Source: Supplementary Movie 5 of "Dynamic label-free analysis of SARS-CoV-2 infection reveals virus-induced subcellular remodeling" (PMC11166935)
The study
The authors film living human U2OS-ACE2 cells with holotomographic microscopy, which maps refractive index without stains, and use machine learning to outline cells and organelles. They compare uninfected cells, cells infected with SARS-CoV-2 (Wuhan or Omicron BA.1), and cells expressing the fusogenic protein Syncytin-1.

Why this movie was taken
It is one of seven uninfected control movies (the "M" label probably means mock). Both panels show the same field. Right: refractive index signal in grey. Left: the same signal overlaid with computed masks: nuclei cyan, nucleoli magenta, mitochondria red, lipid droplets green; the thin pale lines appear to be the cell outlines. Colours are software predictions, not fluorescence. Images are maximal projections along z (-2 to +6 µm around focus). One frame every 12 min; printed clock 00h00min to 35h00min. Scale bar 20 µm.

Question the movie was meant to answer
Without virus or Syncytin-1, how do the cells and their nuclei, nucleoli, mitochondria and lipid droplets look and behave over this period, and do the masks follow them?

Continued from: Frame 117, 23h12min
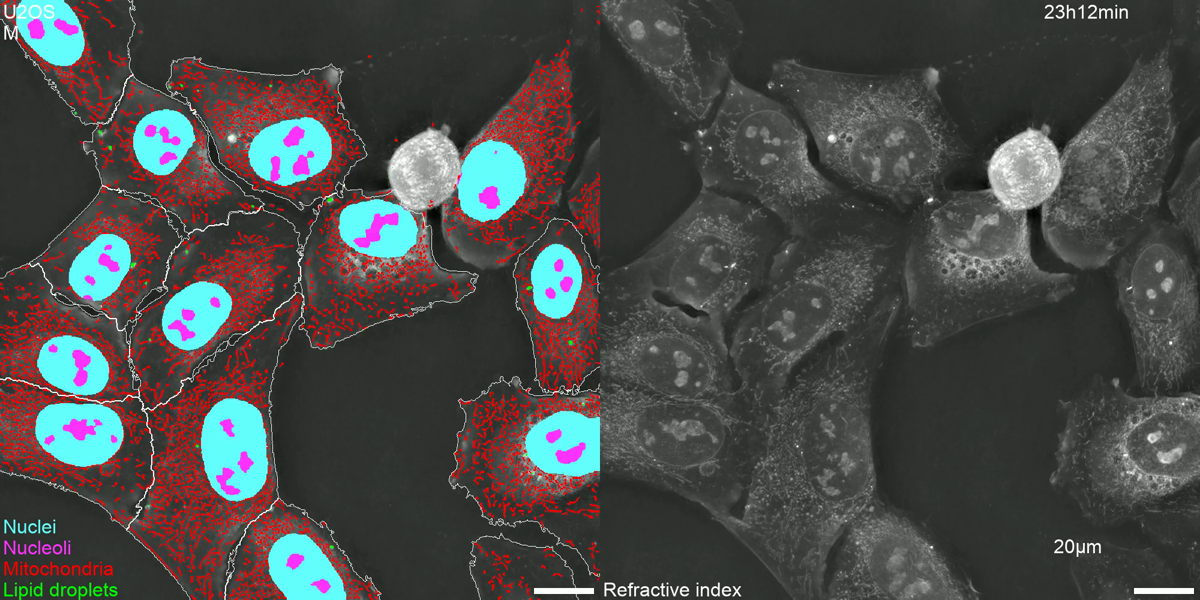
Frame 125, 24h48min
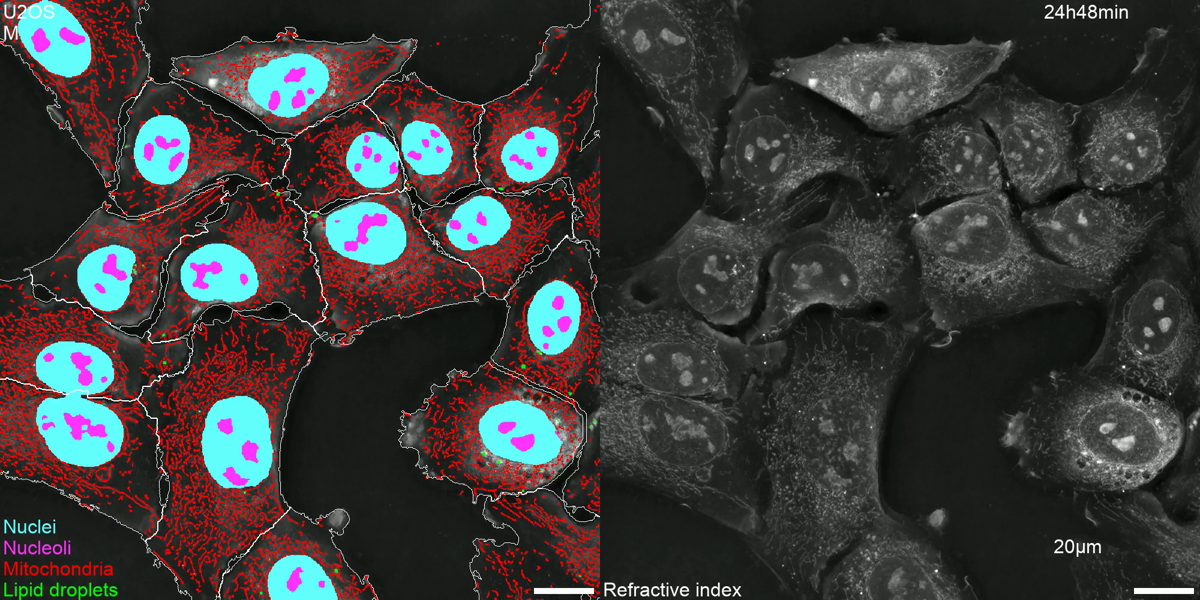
The two neighbours divide almost in step, confirming that the right-hand cluster cell was next. By 23h24 the sphere is two bodies on a narrow bridge, and the right-hand cell is a sphere crossed by a dense band, probably a metaphase plate. At 23h36 that cell is a furrowing pair with a chromatin band in each half, about 18 µm apart: anaphase, one 12-min interval later. Its daughters separate by 23h48. Both mothers are probably the newcomer's two daughters born at 09h24, so this is a sister pair keeping time. All four daughters have nuclei with several small nucleoli by 24h12. In other cells, nucleoli reform at separate rDNA sites and later coalesce, which fits these numerous small ones. The daughters flatten, and a slit separates even the most closely apposed nuclei, so this crowding is not fusion.

The leftmost cluster cell pulls away from 24h12 and by 24h48 is a dense spindle. It keeps its nucleoli, so it may be preparing for mitosis or simply losing adhesion; a chain cell spreads into its place. The lowest cluster cell's low-index vesicles shrink, suggesting reversible vacuolation.

The masks miss both mitotic cells at 23h24, then omit one daughter's nucleus and give another a ragged one at 24h00, recovering by 24h12.

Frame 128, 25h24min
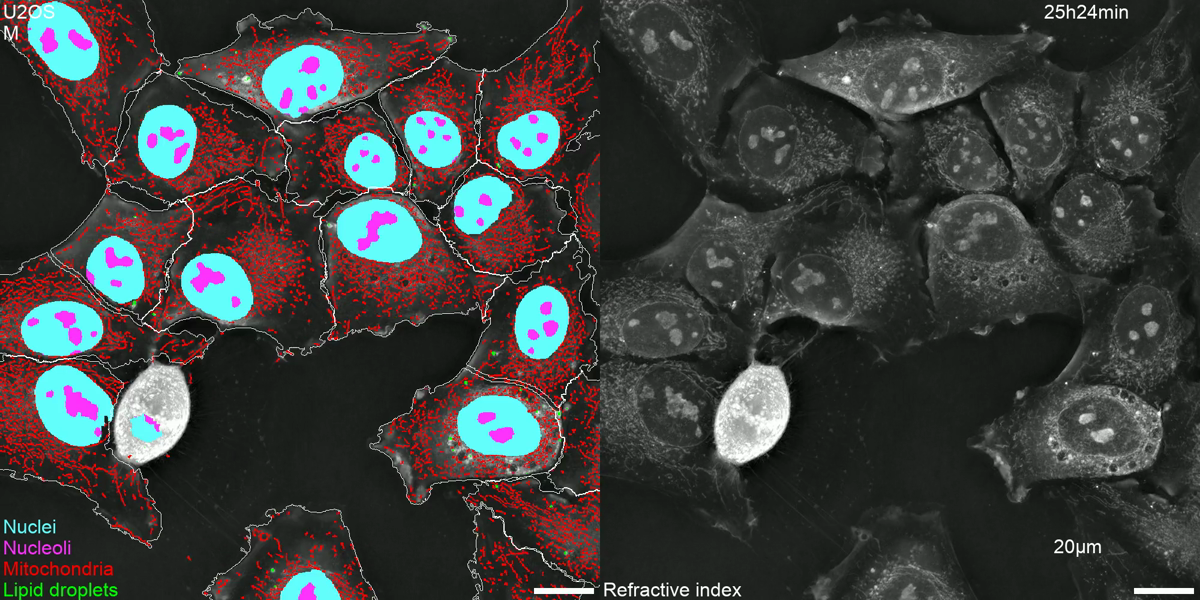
The large flat cell between the chain and the lower field enters mitosis. It is still spread, with masked nucleoli, at 25h00, but by 25h12 it is a dense, tapered body trailing radial retraction fibres, and by 25h24 a compact oval. A dense band crossing its middle is probably chromosomes gathering at a metaphase plate, though the projection cannot settle that. Its fast retraction fits adhesion loss and cortical contraction. It frees its neighbours' borders, and the cells above now ruffle along the exposed edge, as often happens when contact inhibition is relieved.

The dense spindle cell at the top does not round up: it keeps its nucleus and nucleoli and lengthens over its right-hand neighbours, which weakens the idea that it was preparing for mitosis. The dense vacuolated cell to the lower right also respreads, pushing out a pointed protrusion while its vesicles persist. Outlines stay separate.

The masks call retraction fibres mitochondria at 25h12, then reduce the mitotic cell to a small false nucleus, with part of the dense band labelled nucleolus.

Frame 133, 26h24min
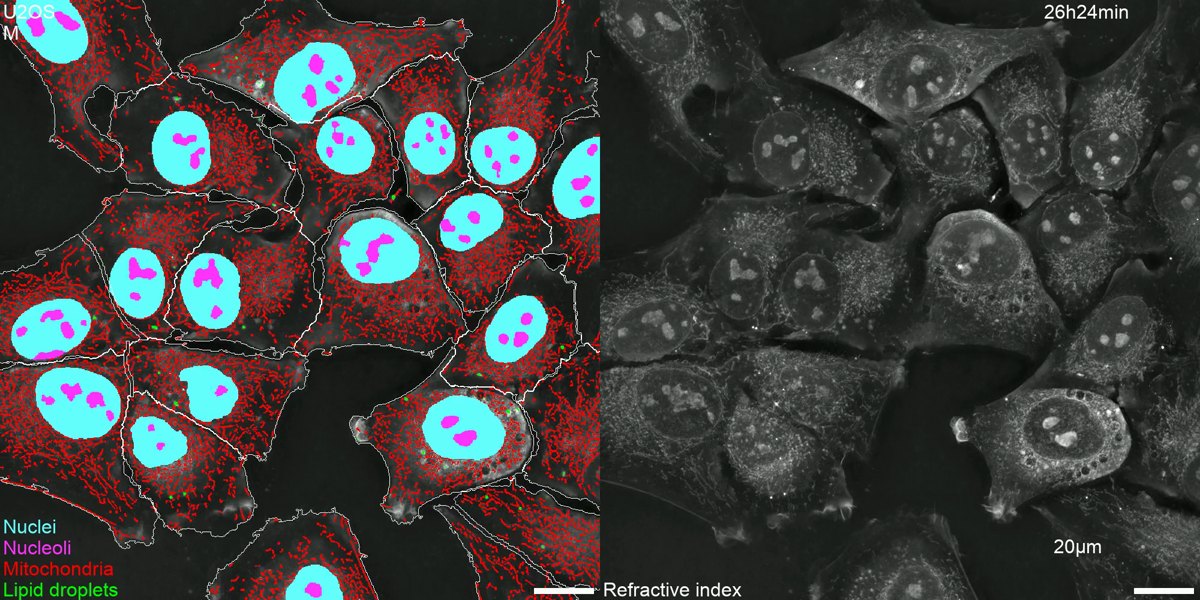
The rounded cell divides in two and both daughters return to interphase within an hour, so the dense band at 25h24 was very probably a metaphase plate. By 25h36 a deep furrow pinches the cell between two compact chromatin bands, as in late anaphase or telophase. By 25h48 the bodies have lost their bands; the upper one flattens first, and by 26h00 both are spread, the upper reaching into the open space. This fits falling Cdk1 activity relaxing the cortex and restoring adhesion. Small nuclei with a nucleolus become maskable between 26h12 and 26h24. A boundary persists between the siblings, and a slit separates the upper one from the cells above.

The cluster's lowest cell draws its upper margin into a dense, domed rim and gaps open around it. It keeps its nucleus and nucleoli, so this could be local contraction or early rounding.

The vacuolated cell's protrusion narrows to a dense knob, probably retracting. The masks miss the daughter nuclei until 26h12, then draw them ragged or notched.

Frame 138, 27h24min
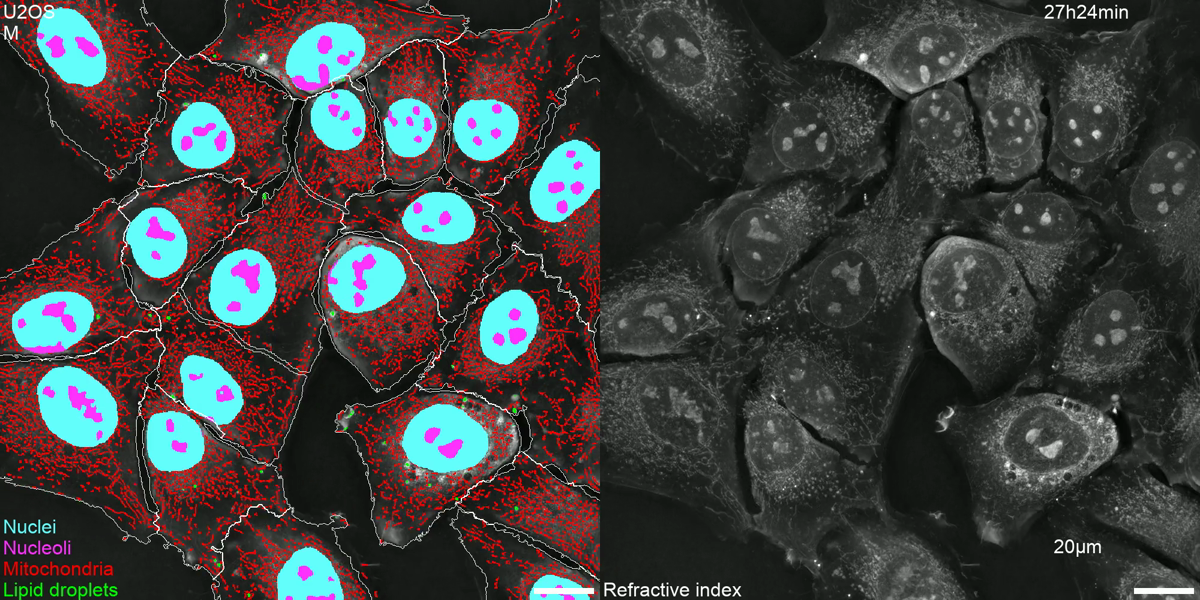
No cell divides this hour; the sheet rearranges as neighbours trade territory. The cluster's lowest cell keeps its nuclear outline and nucleoli but withdraws its lower-left margin after 26h48, becoming a compact teardrop with a dense rim by 27h24. Local actomyosin contraction or lost adhesion explains this better than rounding, though later mitotic entry isn't excluded. The adjoining chain cell advances into the vacated space: its nucleus shifts about 10 µm and its mitochondria fan ahead of it, while the gaps above close by 26h48. Its left-hand neighbour moves upward, and its lower margin contracts into a dense edge as a gap opens behind.

The newest siblings keep maturing: their nuclei become smooth, larger ovals, each with more than one nucleolar patch, consistent with nuclear import and resumed rRNA synthesis. The slit widening between them indicates separation rather than fusion.

The masks follow the nuclei well, but persistently label part of the lowest cell's dense nuclear edge as nucleolus.

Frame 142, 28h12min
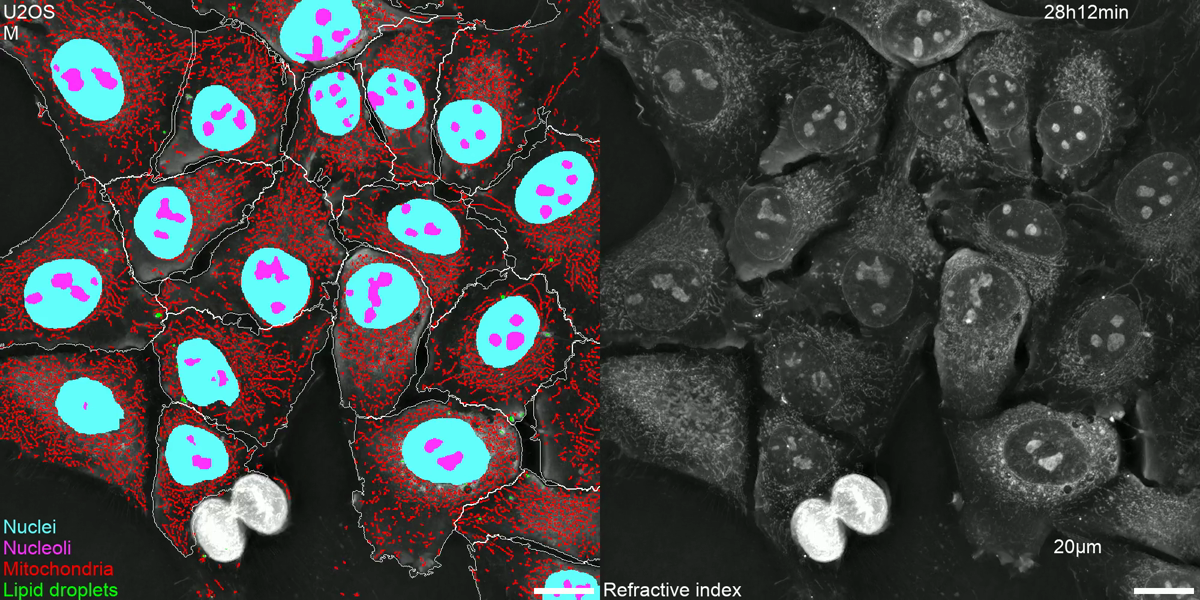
The cell at the lower field edge goes from flat interphase to a cleaving pair in at most 36 min. It is still spread with a nucleus at 27h36, then by 27h48 is a dense sphere drawn up against the younger sibling's margin. At 28h00 an irregular dense band crosses it, probably chromosomes gathering at or near metaphase, and by 28h12 a deep furrow divides it. A broad dense patch within each half is probably segregated chromatin, though anaphase itself falls between frames.

The large flat cell to its left is probably next. Its nucleoli and nuclear rim, clear at 27h48 and already softer at 28h00, have nearly vanished by 28h12 while it remains spread, as expected when mitotic kinases disassemble nucleoli and the nuclear envelope before rounding.

The teardrop cell keeps its nucleoli and lengthens downward to meet the vacuolated cell, favouring remodelled adhesion over early mitosis. The vacuolated cell has withdrawn its knobbed protrusion and spreads a ruffled lamella below.

The masks leave the dividing pair unlabelled and still draw a shrunken nucleus in the presumed prophase cell.

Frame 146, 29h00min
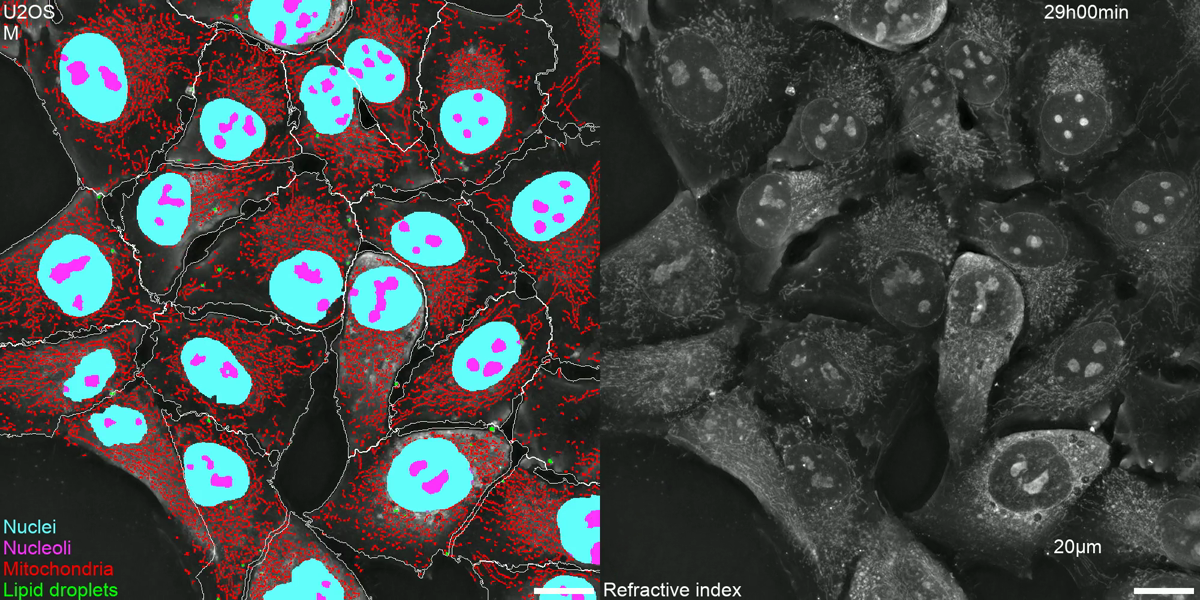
The suspected prophase cell does enter mitosis, and goes from nucleolar loss to daughters with masked nucleoli in about 48 min. By 28h24 it has contracted into a dense spindle shape, with chromosomes in a plate across its long axis. At 28h36 two bands lie about 20 µm apart along that axis: anaphase, with segregation within one 12-min interval. A cleft divides the daughters by 28h48, and small nuclei are masked by 29h00. Like the top chain cell at 18h48 and unlike the spherical cells, this one never fully rounds in the sampled frames, probably because it keeps much of its adhesion, which may also help align the spindle with its length.

The cleaving pair flattens by 28h24, and its daughters settle against the lower field edge, lying partly over one another; from 28h48 the masks give them a single outline and one lobed nucleus. The middle chain cell's nucleus shifts about 10 µm toward the teardrop cell, but their boundary persists, favouring migration over fusion.

The masks call the chromosomes nucleoli, join both anaphase sets into one nucleus, then miss one daughter's nucleus at 28h48.

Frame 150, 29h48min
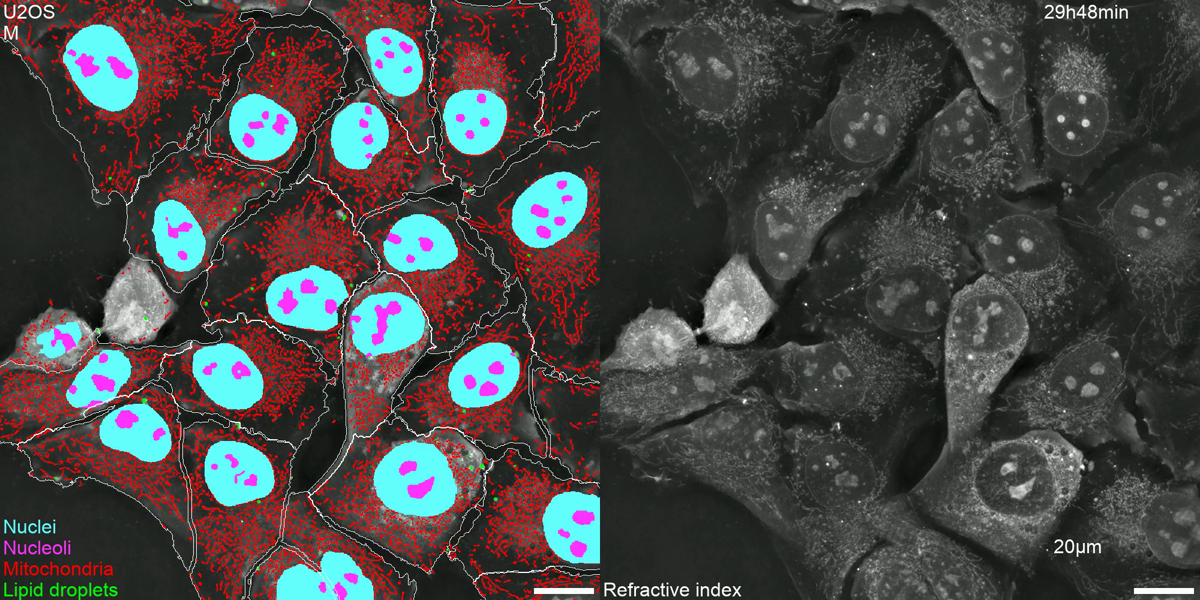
The cell bordering the newest siblings divides, going from spread at 29h12 to two daughters by 29h48. Its nucleoli fade first, consistent with prophase. By 29h24 it has contracted into a dense dome with chromosomes in a broad band, which sharpens into a metaphase plate at 29h36. Twelve minutes later two compact bodies sit about 30 µm apart, joined by a narrow bridge. They separate roughly perpendicular to the plate, as expected if its spindle sets the cleavage axis; anaphase falls between frames.

The newest siblings' nuclei enlarge into smoother ovals, consistent with continued nuclear import. At the top, two touching nuclei move apart, each within its own outline, confirming that their crowding was not fusion, and the dense former cluster cell above them leaves the field by 29h24 without having divided. The teardrop cell keeps its nucleoli and its dense rim softens, further weakening mitotic entry.

The masks call the plate nucleolus, then give one daughter a ragged nucleus and the other none. The lobed nuclear mask at the lower edge most likely covers the overlapping nuclei of the pair that cleaved at 28h12; by 29h48 a cell outline crosses it.

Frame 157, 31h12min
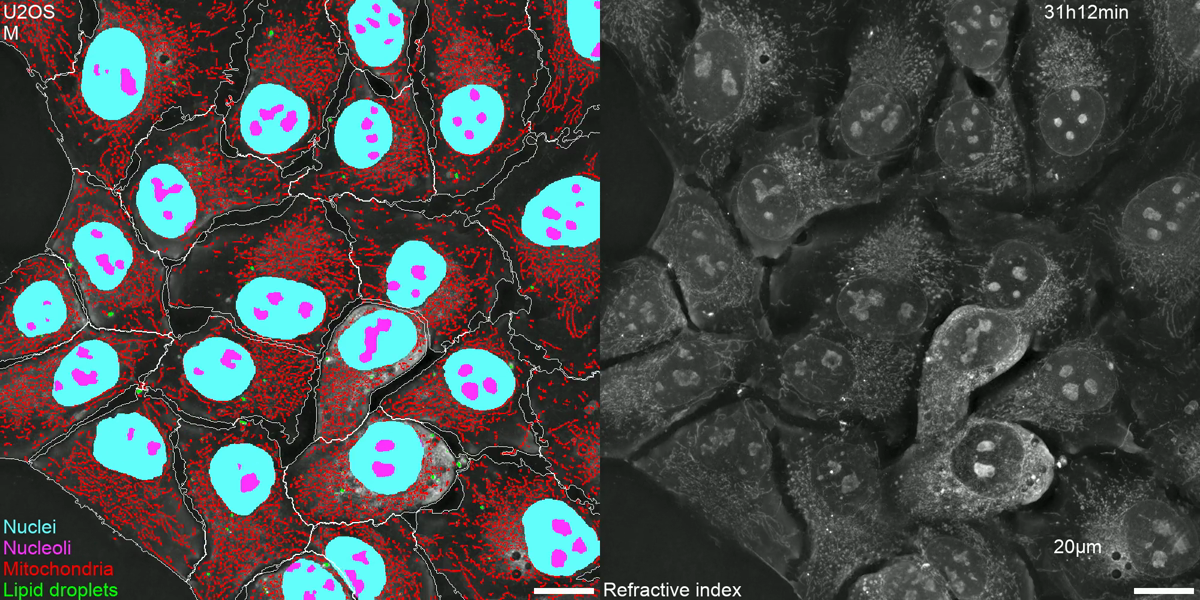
The dividing pair returns to interphase, with adhesion recovering faster than the nuclei. The two dense daughters are flat by 30h00, within one 12-min interval. Small nuclei become maskable at 30h12, and that of the daughter nearer the chain lengthens from about 18 to at least 22 µm by 30h36, as expected from nuclear import and chromatin decondensation. Its nucleoli go from one to several patches by 30h24; its sibling shows one patch then and three by 30h36. A slit still separates the siblings.

The teardrop cell pulls in its tail and bends as a gap opens beside it; its dense edge sharpens again. The vacuolated cell also rounds its outer margin, but both keep nucleoli, favouring contraction over mitosis. Round low-index vacuoles appear in two other cells by 30h48, so uninfected cells form these repeatedly, probably by macropinocytosis.

At the lower edge, the lobed mask resolves into two nuclei with a cell outline between them by 30h36 and a thin dark line along their contact at 31h12. They are most likely the two daughters of the cell that cleaved at 28h12, overlapping while they spread, rather than one binucleate cell.

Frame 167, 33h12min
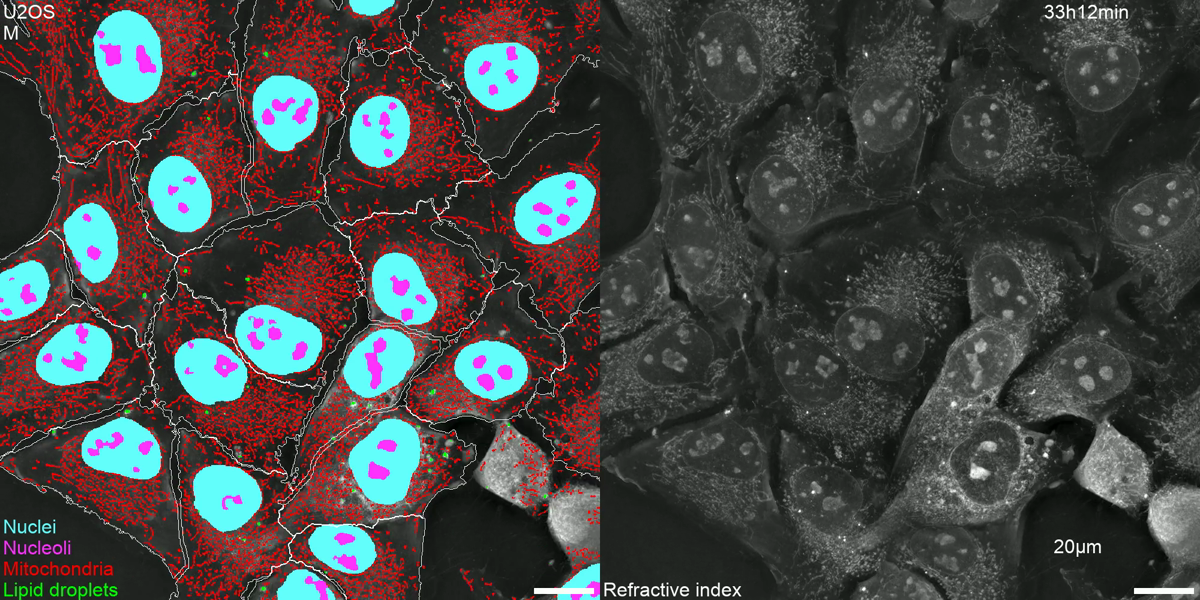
The large flat cell at the lower right, one of those with low-index vacuoles, divides, so vacuolation here does not prevent mitosis. It is still spread with masked nucleoli, and with its vacuoles, at 32h36. By 32h48 it has contracted into a dense body, leaving bare substrate with faint retraction fibres. At 33h00 it is a deeply furrowed pair with a compact chromatin band in each half, late anaphase or telophase, so interphase to segregated chromosomes takes at most 24 min. By 33h12 the bands have dispersed and two bodies meet at a narrow junction, daughters in late cytokinesis.

The teardrop cell straightens and spreads downward while its dense rim fades. Its nucleoli persist, so relaxed contraction and renewed adhesion explain its shape better than mitotic entry. The long-vacuolated cell also flattens, and after 32h48 widens its margin toward the vacated space. In the middle of the chain, one nucleus moves about 10 µm to lie against its neighbour's, but a boundary persists, favouring crowding over fusion.

The masks draw a nucleus with scattered "nucleoli", probably chromosomes, in the mitotic cell at 32h48, call the chromatin bands nucleoli at 33h00, then omit both daughters' nuclei at 33h12.

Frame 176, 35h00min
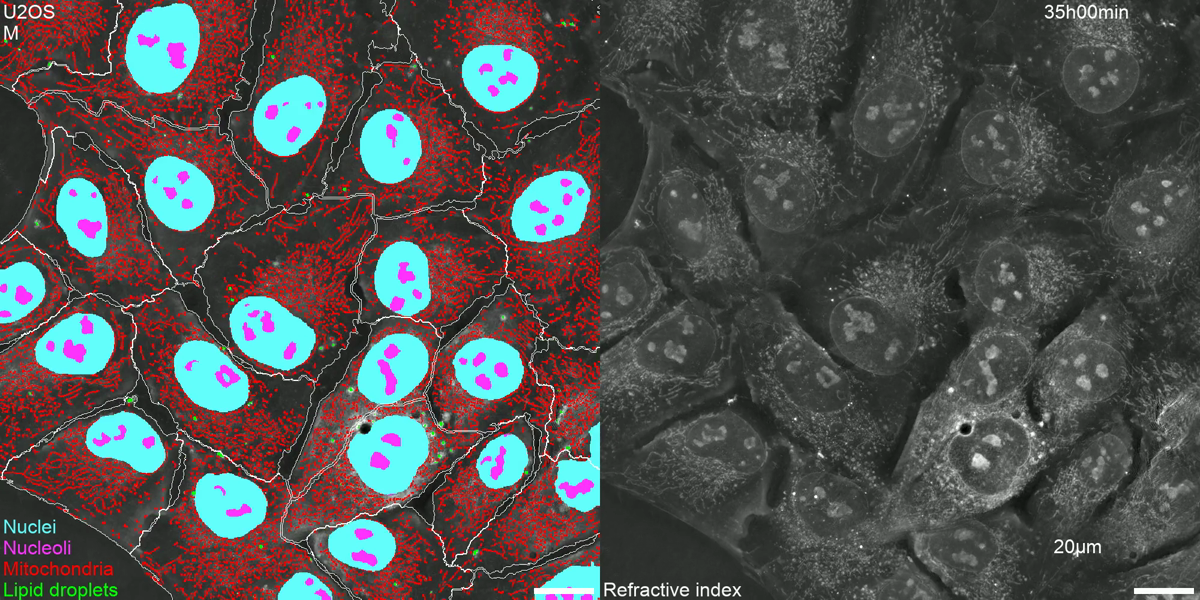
The last division ends in two separate interphase daughters, completing the uninfected baseline. The dense pair flattens by 33h36, and the better-visible daughter's nucleus then lengthens from about 12 to 19 µm by 35h00, consistent with nuclear import and chromatin decondensation. One masked nucleolar patch becomes several by 34h00. The daughters and their neighbours close most of the bare gap by 34h36, restoring the sheet through spreading, while outlines remain between the cells.

A round low-index spot about 4 µm wide appears beside the long-vacuolated cell's nucleus by 34h24 and persists to 35h00. It lies on the border with the teardrop cell, and at 34h36 the dark line between the two cells runs into it, so it could be a pocket trapped between them as well as a large or merged macropinosome. That line also argues against fusion of these two closely packed cells, and both keep their nucleoli.

Across 35 h, repeated divisions fill the field with cells that mostly have one visible nucleus, and no fusion is seen; the crowded lower-edge pair draws apart across a widening slit at 34h00. Lipid droplets stay sparse. The masks follow interphase organelles well, but a neighbour's lobed nuclear mask at 34h00–34h24 is transient.

